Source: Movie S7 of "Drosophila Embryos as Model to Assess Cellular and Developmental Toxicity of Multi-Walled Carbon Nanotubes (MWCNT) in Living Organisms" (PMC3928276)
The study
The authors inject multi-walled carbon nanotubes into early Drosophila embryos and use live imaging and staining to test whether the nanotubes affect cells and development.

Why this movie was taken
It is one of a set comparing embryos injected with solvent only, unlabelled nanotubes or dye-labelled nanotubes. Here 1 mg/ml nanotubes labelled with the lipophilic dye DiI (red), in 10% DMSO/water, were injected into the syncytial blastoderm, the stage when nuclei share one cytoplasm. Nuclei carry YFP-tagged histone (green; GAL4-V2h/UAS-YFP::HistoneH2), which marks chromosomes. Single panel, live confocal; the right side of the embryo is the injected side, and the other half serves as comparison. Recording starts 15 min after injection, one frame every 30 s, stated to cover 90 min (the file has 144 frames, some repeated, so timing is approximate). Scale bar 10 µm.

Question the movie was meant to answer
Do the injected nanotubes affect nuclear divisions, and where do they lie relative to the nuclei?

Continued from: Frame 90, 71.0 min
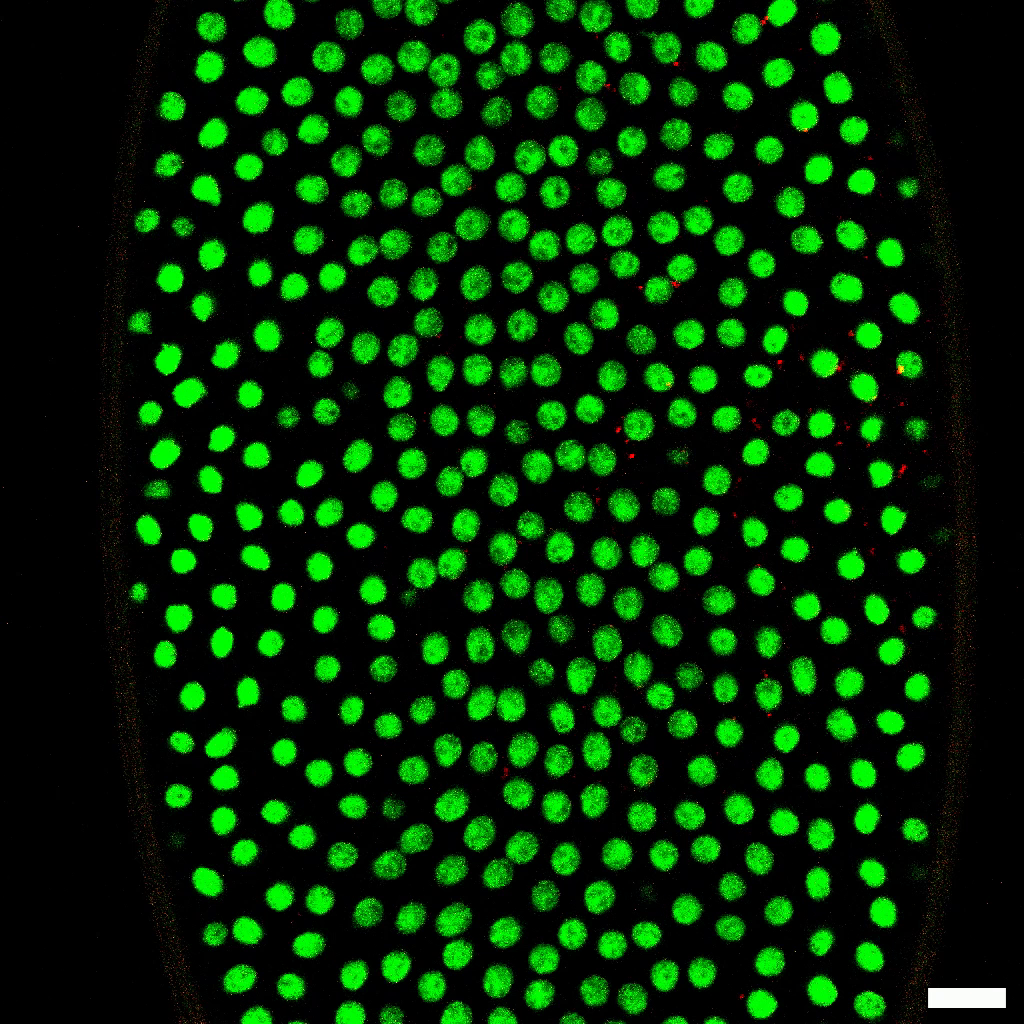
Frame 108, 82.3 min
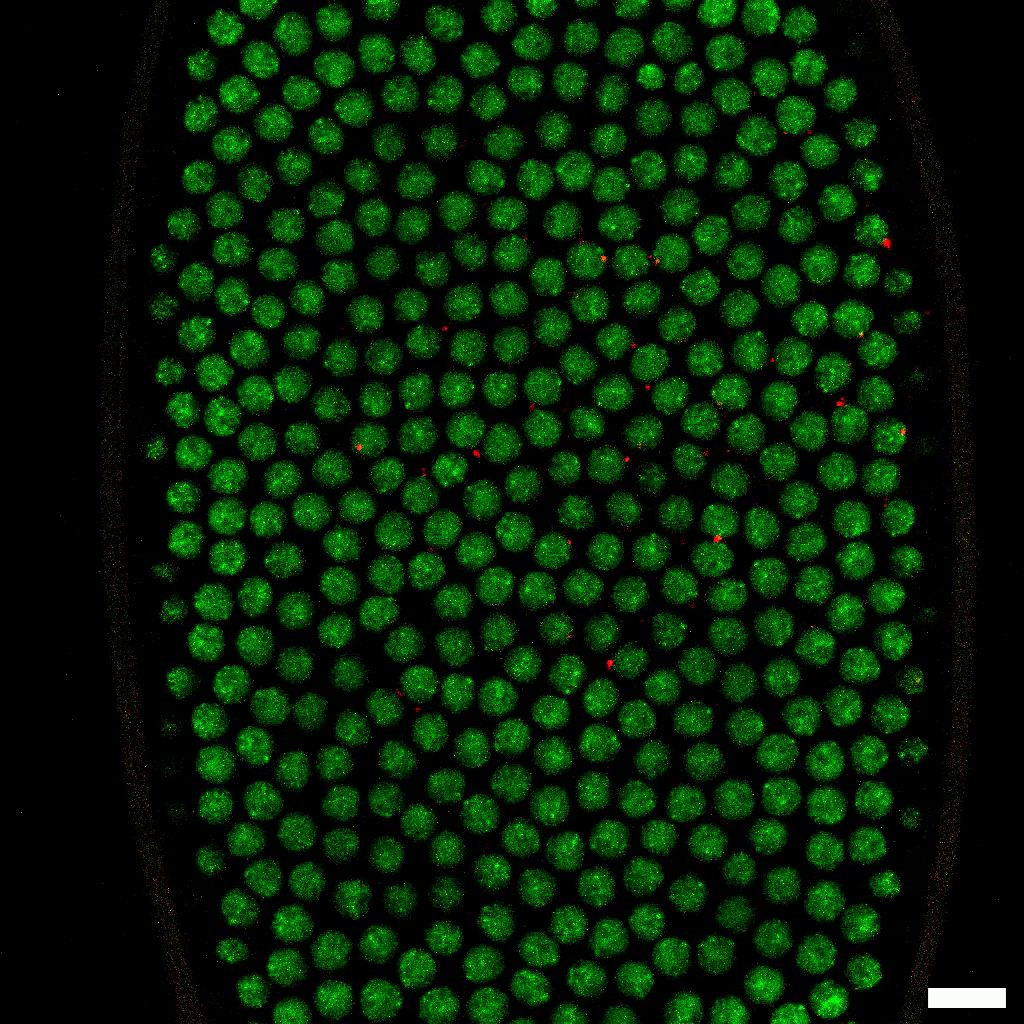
The nuclei have settled into a long interphase, with chromosomes dispersed. Most swelling, from about 4 to nearly 5 µm across, came in the first few minutes, and both margins caught up by about 75–77 min, so nanotubes caused no lasting delay. Crowded nuclei then spread into an even array, probably through cytoskeletal spacing. After three mitoses, this density and quiescence suggest cycle 14, when cellularization and broad zygotic transcription normally begin; membranes are unlabelled, so neither is visible. Small histone-YFP foci persist from about 77 min without coarsening into prophase threads, so they are probably compacting heterochromatin.

The two daughters of the bridged pair can be followed continuously to a spot near the injected side. They first swelled almost like their neighbours, one staying brighter, but from about 80 min both shrank while most neighbours kept their size. Missegregated or damaged DNA may have stunted them, or they are beginning to sink; no large clump touches them.

Clumps became scarce, then reappeared between and against nuclei, including a few on the uninjected side, so some may have spread. About a quarter of the few clumps now lie over nuclear profiles, far more than before but still about half of what chance placement would give; one plane cannot show entry.

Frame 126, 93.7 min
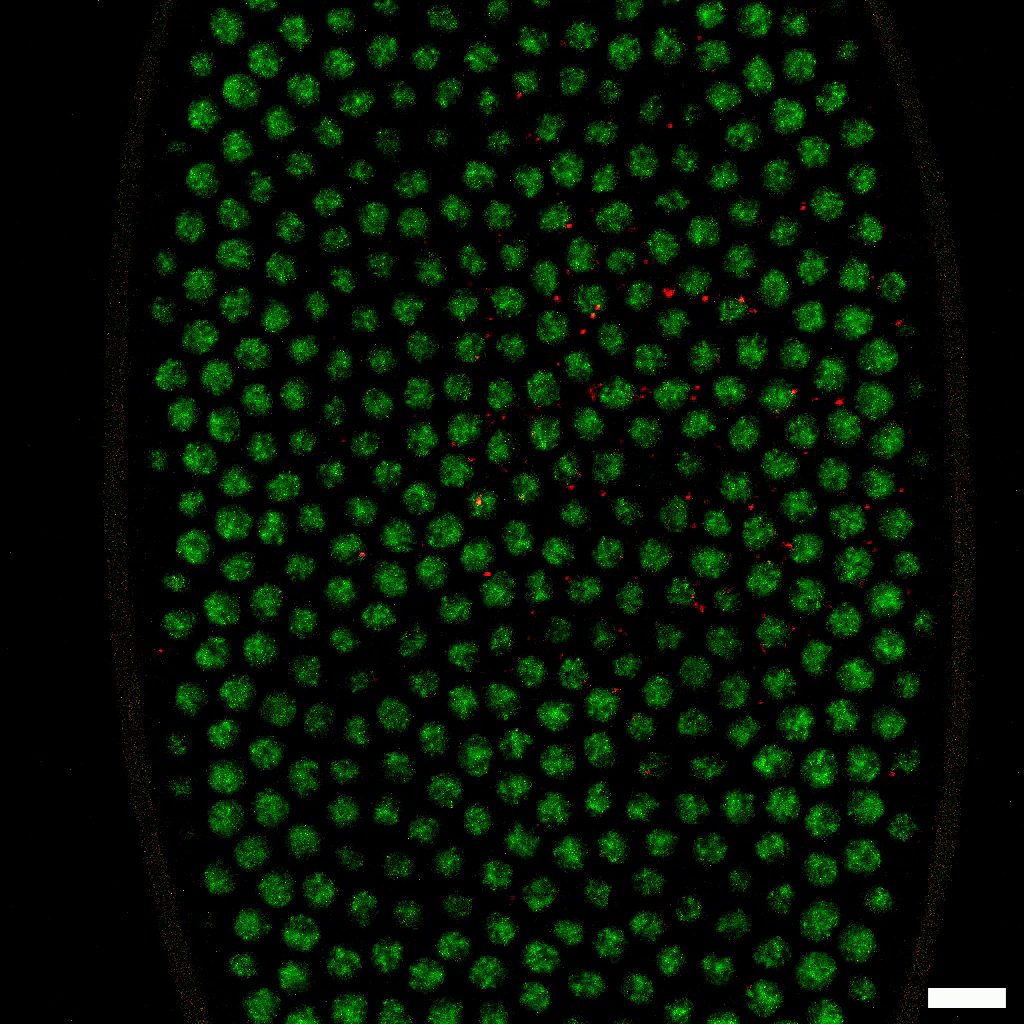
The nuclei remain in a long interphase and are probably remodelling for cellularization. Their outlines gradually shrank from about 5 to 4 µm across mid-embryo, less along the margins, and became notched and lobed. This fits cycle 14, when spherical nuclei normally become elongated as the membrane grows in between them (PMC5499137), helped by microtubules and lamina proteins such as Kugelkern. A single plane would cut narrower profiles centrally and more oblique, wider ones at the margins, although a shifting focal depth could contribute. Histone-YFP became patchier without forming threads or plates, so chromatin reorganization is likelier than another prophase. Both sides change alike, so nanotubes show no evident effect on remodelling.

The two bridged daughters left the layer: each profile shrank to a dot and vanished, one by about 86 min and the other by about 88, leaving a gap while the surrounding nuclei stayed in view. That is what sinking below the plane would look like, and cortical nuclei are known to be eliminated after mitotic defects (PMC5374399). A third nucleus, dim since early in this interphase, also faded by about 90 min beside clumps on the injected side, so loss near nanotubes cannot be dismissed, though no cause is visible.

More small clumps entered the plane on the injected side, probably carried by cytoplasmic flow. About one in seven overlaps a nuclear profile, fewer than chance, which still cannot prove entry.

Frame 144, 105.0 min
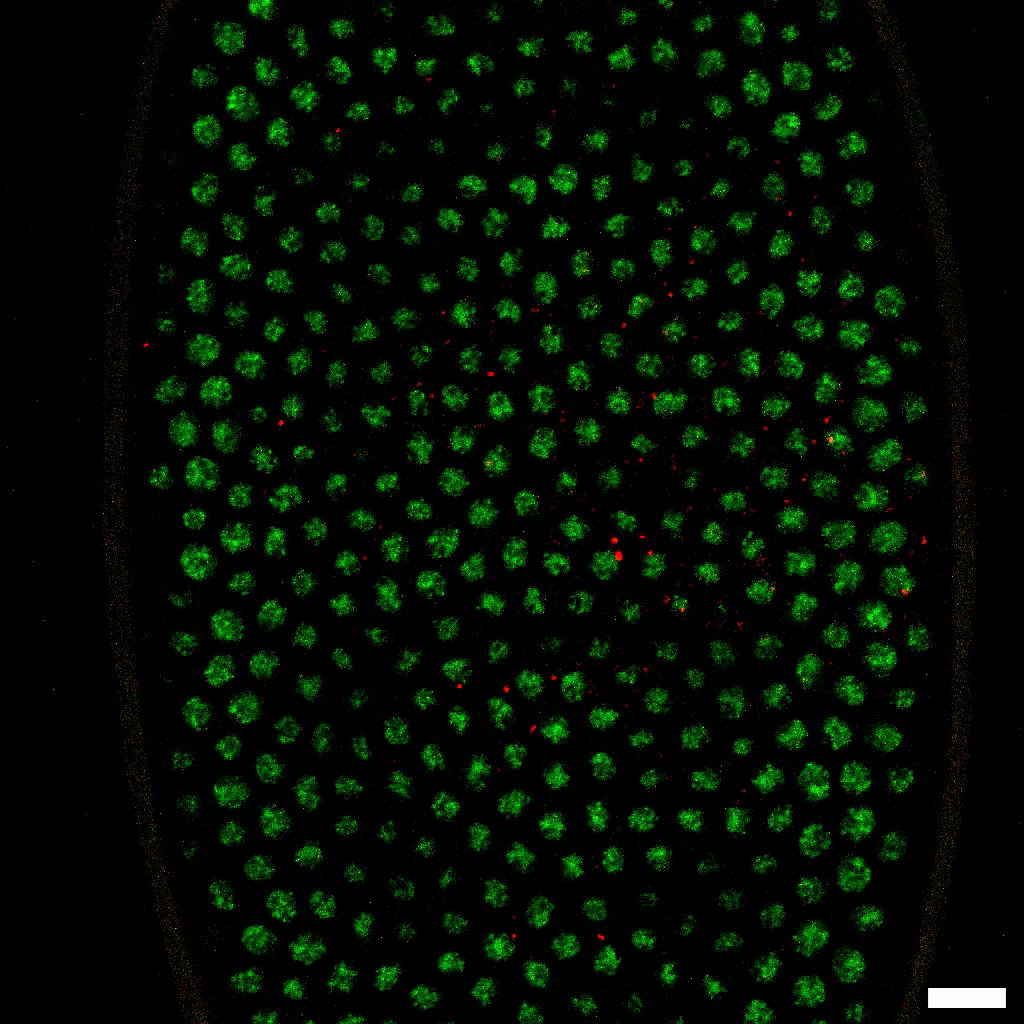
The nuclei stay in cycle 14 interphase, probably still elongating for cellularization. Counting distinct images at the stated 30 s, the last mitosis was about 24 min ago, a time when membranes would normally be growing in. Their profiles narrow gradually, from about 4 to 3.5 µm across mid-embryo, less along the margins. Histone-YFP now forms coarse blocks separated by dark clefts, giving many nuclei a lobed outline. In normal embryos, microtubule bundles groove the nuclear envelope at this stage while heterochromatin and nucleoli form; either could create the clefts. Focal drift could also narrow the profiles, but not easily explain coarser chromatin. Nuclear profiles also narrow at this stage in the companion solvent-only embryo.

Nuclei keep their neighbours and drift together by less than 2 µm, fitting an anchored array. Clumps change position faster, so many probably remain mobile in cytoplasm or ride on microtubules. They still lie mainly between nuclei; about one in ten overlaps a nuclear profile, half of what chance would give, which cannot prove entry.

Dim nuclei occur on both sides, suggesting varied depth. Three synchronous mitoses and similar remodelling on both sides show no obvious nanotube toxicity here, though membranes and later development remain untested.

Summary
In the syncytial blastoderm, nuclei share one cytoplasm, and maternal Cdk1 cycles drive DNA replication and mitosis without cytokinesis. Three near-synchronous divisions each doubled nuclear density. From early prophase at 15.0 min, chromosomes reached metaphase by 18.8, anaphase by 22.6, telophase at 23.8 and interphase by 27.0 min. The second division formed plates by about 37 min, separated sisters around 40–41 and returned to interphase by 46.5 min. The third reached plates at about 61–64 min, began anaphase near 65 and had central nuclei in interphase by 71.0 min. The labels probably stretch time: every sixth stored frame is a repeat, and the 120 distinct images span 60 min at the stated 30 s. On that count the last two full cycles took about 12.5 and 17 min, consistent with the normal lengthening of cycles 12 and 13 through declining Cdk1 activity and the replication checkpoint (PMC5963817). After each mitosis, histone-YFP dispersed as nuclei swelled, probably through protein import, and cytoskeletal forces probably restored spacing. By 82.3 min the nuclei had stopped dividing, probably in cycle 14. By 105.0 min their profiles were smaller, notched and patchy, fitting pre-cellularization remodelling. Membranes were unlabelled, so cellularization was not seen.

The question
Largely answered for this embryo. The nanotubes did not visibly block or slow division. Equal strips on the injected and uninjected sides went from 15 nuclei each to about 30, 60 and 118. Nuclei beside clumps condensed, aligned, separated and re-entered interphase with the others (18.8–27.0, 40.8–46.5 and 64.7–71.0 min). The companion solvent-only embryo, counted the same way, took about 13 and 20 min for the matching cycles, so these were not prolonged. The injected margin lagged in the second anaphase, but the uninjected margin lagged in the third (67.9–69.1 min), which favours a mitotic wave. Rare missegregation or nuclear loss cannot be tied to or cleared of nanotubes with one embryo per condition. Nanotubes lay in cytoplasm between nuclei and remained densest on the injected side (15.0, 46.5, 105.0 min). Only 1–3% of clumps lay over nuclei in the second and third interphases, against 25–38% expected by chance. In cycle 14 overlap rose to 10–25%, still about half of chance, and a single optical plane cannot establish entry. DiI marks nanotubes only if it stays attached.

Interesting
One pair kept a chromatin strand while its neighbours rounded up (69.1 min). Both daughters can be followed: they shrank from about 80 min and vanished by about 88 min, leaving a gap (93.7 min). This could be missegregation followed by removal into the yolk, as known after mitotic defects (PMC5374399). The bridge and the disappearance are fairly certain; the descent and its cause are inferred. Volume imaging with a centrosome marker, and counts of such losses in solvent and nanotube embryos, would test it.

Entry into the third mitosis began near the midline toward one end, ran along the midline and spread to both margins, whereas the first anaphase began slightly earlier toward ends and margins. Local Cdk1 or Chk1 activity, temperature or injection could shift where waves start. The third wave is clear, its cause unknown. A Cdk1 biosensor in uninjected and solvent-injected embryos would test this.

Clumps changed position and left the plane faster than the anchored cycle 14 nuclei. They may ride cytoplasmic flow or microtubule motors. Their mobility is likely, the mechanism a guess. Fast volume imaging with labelled microtubules, tracer beads and colchicine would separate these options.

